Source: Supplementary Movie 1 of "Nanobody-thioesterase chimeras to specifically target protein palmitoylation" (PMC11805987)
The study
The authors fuse nanobodies to thioesterases, enzymes that remove the fatty acid palmitate from protein cysteines, and test whether this can control palmitoylation of chosen proteins in cells. Palmitoylation reversibly anchors proteins to membranes.

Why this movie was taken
Live HEK293T cells co-express eGFP-Spry2 (Sprouty-2, a palmitoylated protein without integral membrane domains) and APT2-LAMA-G97, a thioesterase fused to a GFP-binding nanobody designed to release GFP when trimethoprim is present. Cells were kept in 10 µM trimethoprim overnight; it was removed and imaging began immediately. Yellow is presumably eGFP-Spry2 and magenta the far-red nuclear dye NucRed Live 647 (colours inferred from the two channels described). Binding of this nanobody can itself alter GFP brightness, so intensity is not a simple measure of protein amount. Single panel, 20x objective, 37 °C. The clock shows minutes since withdrawal, 0 to 77, about one frame per minute. Scale bar 10 µm.

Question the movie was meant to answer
Does the distribution of eGFP-Spry2 within cells change after trimethoprim is withdrawn, and if so, how and when?

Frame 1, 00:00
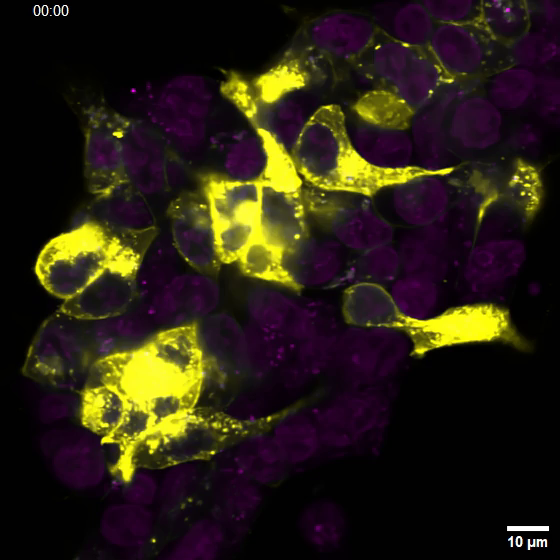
In these HEK293T cells, Sprouty-2, a regulator of receptor tyrosine kinase signalling, has no transmembrane segment and depends largely on palmitate to stay on membranes. In cells generally, DHHC acyltransferases in the Golgi and other membranes attach palmitate to cysteines, and thioesterases such as APT2 remove it, so location reflects a running balance. The experiment will tip that balance. Trimethoprim should have kept the LAMA nanobody from gripping eGFP, and as the drug washes out of the cells, the nanobody should bind and bring APT2 to Spry2. If palmitate is then lost faster than it is replaced, Spry2 should leave membranes for the cytosol.

At the moment of withdrawal, eGFP-Spry2 still looks largely membrane-associated. It outlines the plasma membrane in thin rims, clearest in weakly expressing cells, and gathers in cytoplasmic puncta and dense patches beside nuclei, probably endosomes and Golgi, though no organelle marker confirms this. Most nuclei in expressing cells exclude it, appearing as dark holes. Expression varies widely, and many neighbours show only NucRed. The brightest cells are saturated, which could hide a cytosolic pool, so the moderate expressers are the better readout. The APT2 fusion itself is unseen, so its level in each cell is unknown.

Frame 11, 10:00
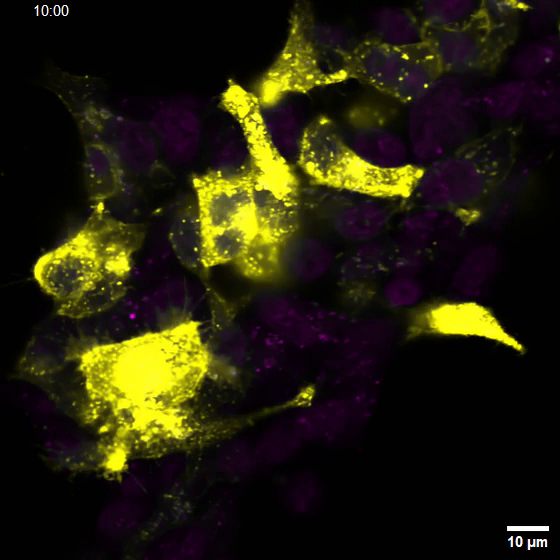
In the first ten minutes, eGFP-Spry2 shows no convincing release into the cytosol. Puncta remain distinct in moderate expressers, including the cells along the upper edge of the cluster, so much of the protein is probably still held on vesicles. Plasma-membrane rims have faded or broken into dots, which could suggest early loss from the surface, but the optical plane has apparently drifted toward the dish. Nuclear holes shrink or close together across many cells, NucRed-stained nuclei dim, and fine filopodia or retraction fibres appear around the large bright cell. A section near the cell base would cut through adherent membrane and peripheral vesicles rather than the rim around the nucleus, so filled nuclear areas do not show Spry2 entering nuclei.

In that bright cell, small dark gaps within the signal are probably organelles excluding Spry2, hinting at a diffuse pool between them, though its saturation makes this uncertain. Trimethoprim washout, nanobody binding and depalmitoylation may all still be under way.

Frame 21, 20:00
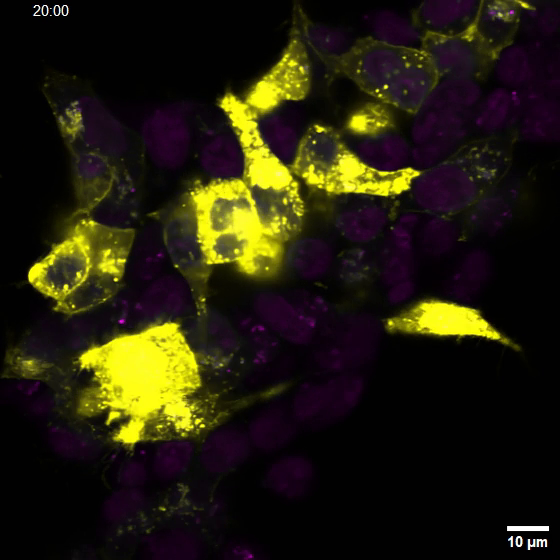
Sprouty-2 is still held largely on membranes at 20 minutes, so any release by APT2 is at most partial. The section lay closest to the dish at about 14 minutes, when NucRed had fallen to a little over half its starting level, and has only begun to climb back. eGFP-Spry2 again traces thin plasma-membrane rims around the moderate expressers along the upper edge, and their vesicular puncta persist. The rim fading at 10 minutes was therefore probably mostly focal drift rather than early loss from the surface.

In the pair at the left of the cluster, a smooth haze fills the cytoplasm of one cell between a sharp rim and a compact, Golgi-like patch. Similar haze was already there in the first ten minutes, so it could be a standing cytosolic pool, or membrane just above or below the section, rather than newly released protein. Nuclei there, and in the bright cell with two dark nuclear holes, still exclude most Spry2.

At the lower-left margin of the large saturated cell a dark gap opens from about 15 minutes, and a hazy, rounded neighbour appears within it by 20. The section probably passed beneath a domed cell and is rising into it, though ordinary edge movement could contribute. The long process below belongs to a separate cell and dims as the section moves, so neither change can be read as Spry2 release.

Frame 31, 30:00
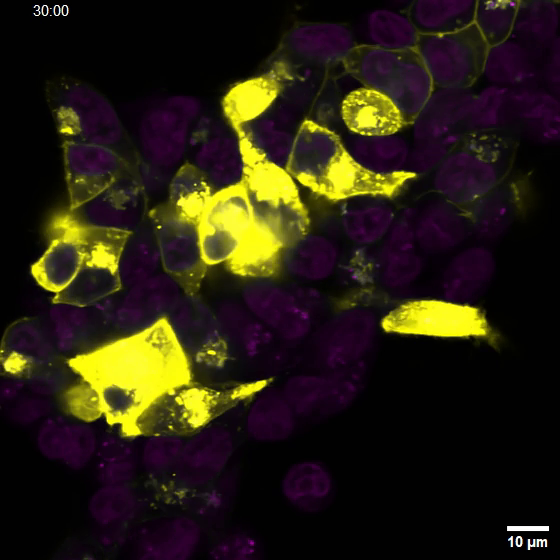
Sprouty-2 is still on the plasma membrane at 30 minutes, which argues against wholesale release by APT2. Continuous rims of eGFP-Spry2 sharpen around the upper-right moderate expressers and the pair at the left of the cluster, whose nuclei remain dark. Scattered puncta become sparser in these cells while compact, Golgi-like patches beside nuclei stand out. Spry2 could be leaving peripheral vesicles first, but the section also seems to have climbed gradually: nuclei sharpen, basal processes blur and a rounded bright cell comes into view. Vesicles near the dish would drop out of such a plane, so their loss cannot yet be credited to depalmitoylation.

In the bright cell with two nuclear holes, haze now covers much of the upper one; blur from signal above or below is likelier than nuclear entry.

The cell with the long process now shows its own granular perinuclear patch, so its Spry2 can be followed apart from the saturated cell beside it. A rounded hole ringed by signal opens at the edge of that saturated cell and is probably a nucleus.

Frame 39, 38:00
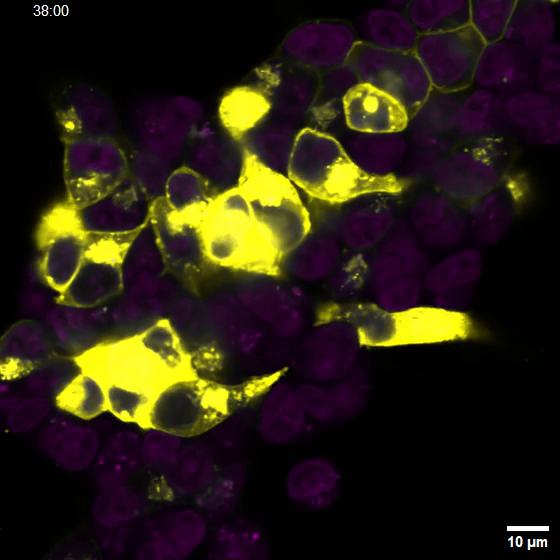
Sprouty-2 still sits mainly on membranes at 38 minutes, but the nanobody may now be engaging it. eGFP-Spry2 looks brighter: its saturated area has grown from about 3.5% of the field at withdrawal to about 5%, although NucRed has only now returned to its starting level. In other work, an enhancer-type anti-GFP nanobody raised EGFP emission about 1.5-fold in solution and 2.5-fold on artificial membranes (PMC7753935). Brightening therefore fits binding as trimethoprim washes out, though a different section through bright cells could add to it.

No cell-wide shift into the cytosol accompanies this. Continuous plasma-membrane rims persist in the upper-right moderate expressers and the pair at the left, where a dense juxtanuclear patch also remains.

The cell with the long process gradually loses the puncta lying over its nucleus, and the nucleus opens as a clear dark hole. The rounded bright cell likewise changes from a puncta-filled disc to a rim around dark spaces and one compact bright body. Dark holes also emerge in or beside the elongated bright cell and at a corner of the saturated one. Such parallel changes fit a section still moving from cell base toward mid-nucleus better than simultaneous vesicle depalmitoylation, although some vesicular loss could be hidden within them.

The smooth haze in one upper-right cell is ambiguous: a local cytosolic pool or an out-of-focus Golgi. The saturated "cell" may in fact be several overlapping cells.

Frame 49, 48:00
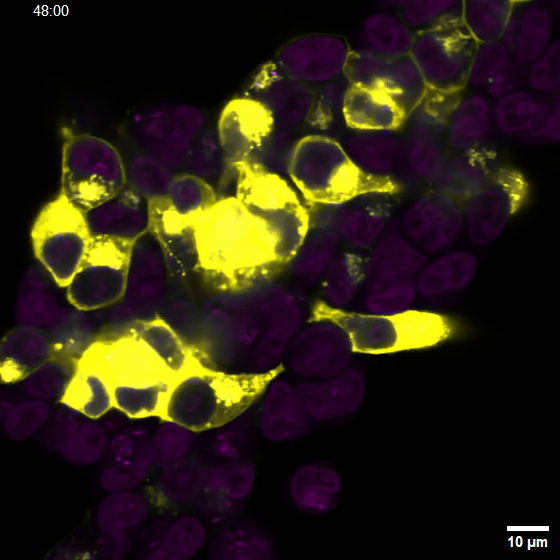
Sprouty-2 remains mostly on membranes at 48 minutes, but a few cells now show a plausible cytosolic pool. In the leftmost bright cell, eGFP-Spry2 fills the cytoplasm smoothly up to its edge, so the plasma membrane stands out less than before. The cell with the long process also gains haze between its puncta. Both would fit partial release by APT2, perhaps in cells with more of the fusion, though saturation and a shifting section could produce the same look.

The upper-right moderate expressers keep their rims, and juxtanuclear patches sharpen within them from about 43 minutes. The smooth haze I noted there was therefore probably out-of-focus Golgi-like membrane, not released protein.

The cell with the long process is also starting to shorten: its nucleus lies about 28 µm from the process tip at 42 minutes and about 23 µm at 48, because the cell body advances while the tip stays in place.

The bright central cell gradually loses its two nuclear holes as puncta appear along its lower edge, while nuclei open in neighbouring bright cells. Cells of different heights crossing the section explain this better than Spry2 entering nuclei.

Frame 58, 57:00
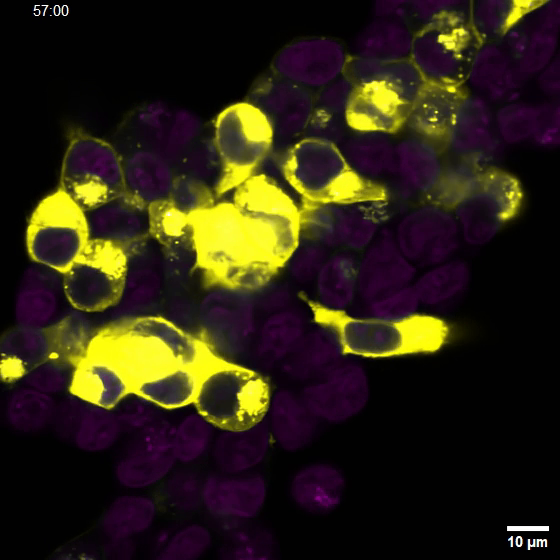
Sprouty-2 is still mostly membrane-bound at 57 minutes, while some cells change shape. In the cell with the long process, the body moves toward a nearly stationary tip, cutting the nucleus-to-tip distance from about 23 µm at 48 minutes to 13 µm at 55. The last stub is then absorbed and the cell is round by 57, with its Spry2 puncta crowded into a dense patch beside the nucleus. The lower cell of the left-hand group likewise rounds and loses its thin contact with a neighbour. Such contraction would crowd vesicles without any palmitate loss, although a section rising through dome-shaped cells could add to it.

The haze I took as possible release in the long-process cell does not spread as it rounds, which weakens that reading. In the lower left-hand cell, by contrast, the cytoplasm and edge brighten while its nucleus stays in focus, and dots along the edge leave the plasma membrane less distinct. That fits nanobody-enhanced eGFP, perhaps with some cytosolic release, better than simple stripping of the surface. In one upper-right moderate expresser the rim thins, but its NucRed-stained nucleus is shrinking too, so the section is probably leaving that cell.

Two dim cells at the right gain haze around puncta from about 54 minutes, either new cytosolic protein or out-of-focus signal. Most nuclei still exclude Spry2.

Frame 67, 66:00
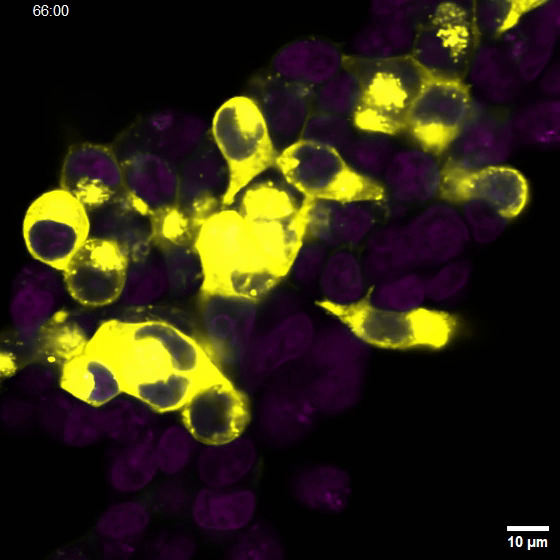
Sprouty-2 remains dense on membranes and in juxtanuclear patches at 66 minutes, but some cells now look smoother in their cytoplasm. In the two dim cells at the right, dark nuclei emerge gradually as the section reaches mid-cell. One resolves into a rim around its nucleus; in the other, smooth eGFP-Spry2 surrounds the nucleus and thickens into a dense pole, with little distinct plasma membrane. This second cell is a fair candidate for a cytosolic pool, although its starting distribution at this height was not seen.

The lower cell of the left-hand group is the better test, because its nucleus has stayed in focus. Its edge has brightened about 2.5-fold since 35–40 minutes and its cytoplasm is hazier, while puncta and a rim remain. Nanobody binding alone could brighten eGFP by that much, so the haze suggests only partial release by APT2. Its exclusion from the nucleus would not rule this out: Spry2 bound to the APT2 fusion is probably too large to enter.

Rims become fainter and dotted in the upper-left and uppermost-right moderate expressers while perinuclear clusters persist. Their NucRed-stained nuclei shrink over the same minutes, so the section is probably passing above them; this is weak evidence for surface stripping. In the rounded cell that lost its process, the dense patch loosens into puncta around the nucleus, suggesting vesicle rearrangement or a different section rather than dissolution into cytosol.

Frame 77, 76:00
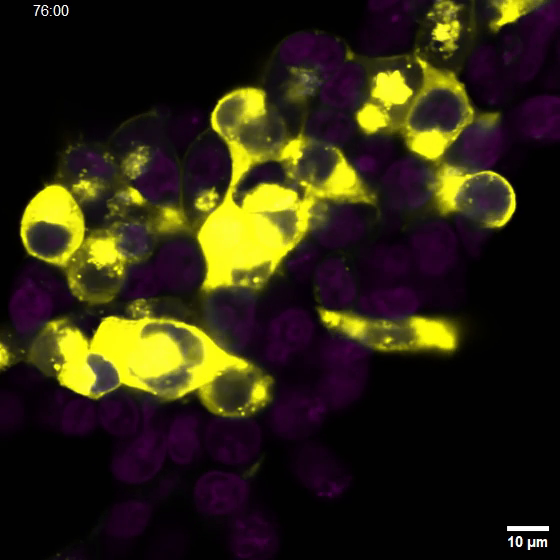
Sprouty-2 is still not flooding the cytosol at 76 minutes, and the fading of some plasma-membrane rims is best explained by the section climbing past those cells. At the upper right, two compact bright bodies stand out as the granular eGFP-Spry2 between them thins. They probably lie in adjacent cells: the larger is a Golgi-like patch beside a moderate expresser, the smaller the last cap of the rounded bright cell below it. The nucleus of that moderate expresser has left the section, and the upper-left cell, which nearly loses its rim but keeps perinuclear clusters, shows a nucleus about half its former area. APT2 could still be removing surface Spry2 there, but these cells cannot show it.

Cells now in the plane keep more than one pattern. The cell at the right has a sharp rim around a clear nucleus. Its upper neighbour has smooth cytoplasm around an equally clear nucleus, with a dense pole, which fits a cytosolic pool beside concentrated membrane. Weak expressers come into view with thin outlines and clustered puncta.

The rounded cell beside the bright group shifts toward its neighbours, its puncta gathering at one side as haze fills its cytoplasm. The lower left-hand cell also looks hazier, its rim less distinct, but its nucleus is blurring as well. Both may hold some released Spry2, but neither proves it.

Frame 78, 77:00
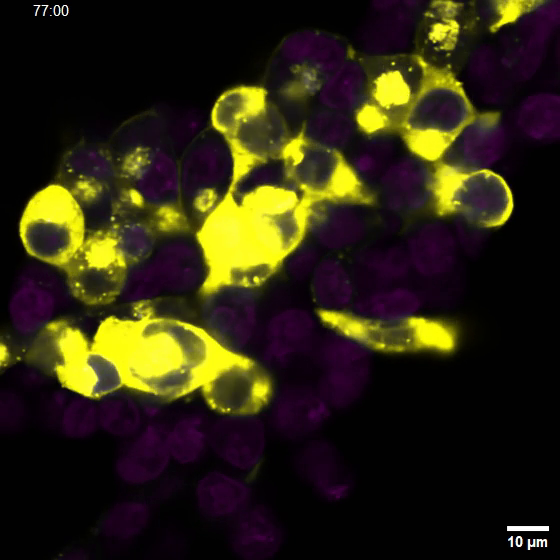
Sprouty-2 does not visibly redistribute in this last minute. The two compact bodies at the upper right persist, as do the sharp plasma-membrane rim of the cell at the right and the crescent-shaped exclusion in the large bright lower group. Small changes in puncta are no larger than ordinary vesicle movement or focus flicker. The lower left-hand cell still shows discrete eGFP-Spry2 puncta around a dark nucleus, so its haze represents, at most, a partial cytosolic pool.

By 77 minutes, the movie supports brighter eGFP-Spry2, as nanobody binding would produce, and smoother cytoplasm in some cells, with membrane and juxtanuclear Spry2 still present. Apparent surface loss occurs mainly where nuclei also leave the section. Incomplete release could mean that re-palmitoylation keeps pace with APT2 or that residual trimethoprim still blocks some nanobody. Sprouty-2 is also reported to bind the membrane lipid PIP2 (PMC7657471), which could hold some depalmitoylated protein at the surface. The shifting section and unseen APT2 levels prevent choosing among these, or assigning a reliable onset time.

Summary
Sprouty-2 normally stays on membranes through palmitate, which DHHC enzymes add and thioesterases such as APT2 remove. Withdrawing trimethoprim should let the nanobody carry APT2 to eGFP-Spry2 and free it, though APT2 and palmitate are not seen here.

At 0 minutes, Spry2 lines plasma membranes, dots the cytoplasm and forms some dense patches. At 10–20 minutes, it remains on vesicles and membranes, but the section has dropped toward the dish, so NucRed dims by almost half. From 30 to 48 minutes the section climbs back through the nuclei: moderate expressers keep clear rims, and compact, probably Golgi-associated patches stand out. eGFP also brightens, its saturated area growing from about 3.5% of the field at 0 to 5% at 38 minutes, when NucRed is back to its starting level, and 6% by 66. This fits binding of an enhancer-type nanobody (PMC7753935), which these authors say causes such brightening. From about 57 to 77 minutes, cytoplasm becomes smoother in some cells whose nuclei are in focus, while others keep sharp rims. Several rims fade, but mostly in cells whose nuclei are leaving the section. Nuclei mostly continue to exclude Spry2.

Meanwhile several cells shorten processes or round up. The net result is brighter, smoother Spry2 in some cells, with rims and juxtanuclear patches remaining and no wholesale cytosolic release.

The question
Partly. The distribution appears to change in some cells: scattered puncta at 00:00 and 20:00 give way to juxtanuclear patches by 48:00 and smoother cytoplasm by 66:00 to 77:00. The clearest case is the lower cell of the left-hand group, whose edge and cytoplasm brighten while its nucleus stays in focus until about 67:00. This is compatible with partial loss of membrane-bound Spry2 after the nanobody engages. But rims persist at 77:00, notably in the cell at the right, and the fading rims at the upper left and upper right cannot be told from the section passing above those cells. The paper's two companion movies of the same treatment also brighten. In one, bright cells pass from puncta-filled to smooth cytoplasm around clear nuclei, with rims kept, but the focal plane shifts there too and neither is a control. Focus, saturation, cell rounding and the absence of a trimethoprim-maintained or inactive-APT2 control prevent firm attribution to depalmitoylation or a reliable onset time.

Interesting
First, cells shorten their processes. The lower long-process cell moves its body toward a nearly stationary tip, the nucleus-to-tip distance falling from about 28 µm at 42 minutes to 13 µm at 55, and is round by 57. The tailed cell above center shortens gradually throughout. This could reflect medium change, light stress or altered Spry2 signalling. I am confident of the first shortening, less of the second because the section climbs, and not of the cause. Test with z-stacks, membrane dye and trimethoprim-maintained controls.

Second, eGFP brightens across the field, and juxtanuclear masses at the upper right are prominent by 66–77 minutes. Nanobody-enhanced fluorescence is the likeliest contributor; better focus on Golgi-like patches and true accumulation are alternatives, and confidence in accumulation is low. Test with Golgi markers, a nanobody-insensitive tag on Spry2, an inactive-APT2 fusion and a DHHC inhibitor.

Third, in the large lower bright group, dark spaces curve around a round, saturated mass from about 59 minutes. They carry NucRed, so they are probably nuclei. A Spry2-rich inclusion or swollen Golgi may indent them, one cell may have engulfed another, or cells may simply overlap. The shape is clear; its interpretation is a guess. Test with unsaturated confocal stacks, membrane labelling and aggresome markers.

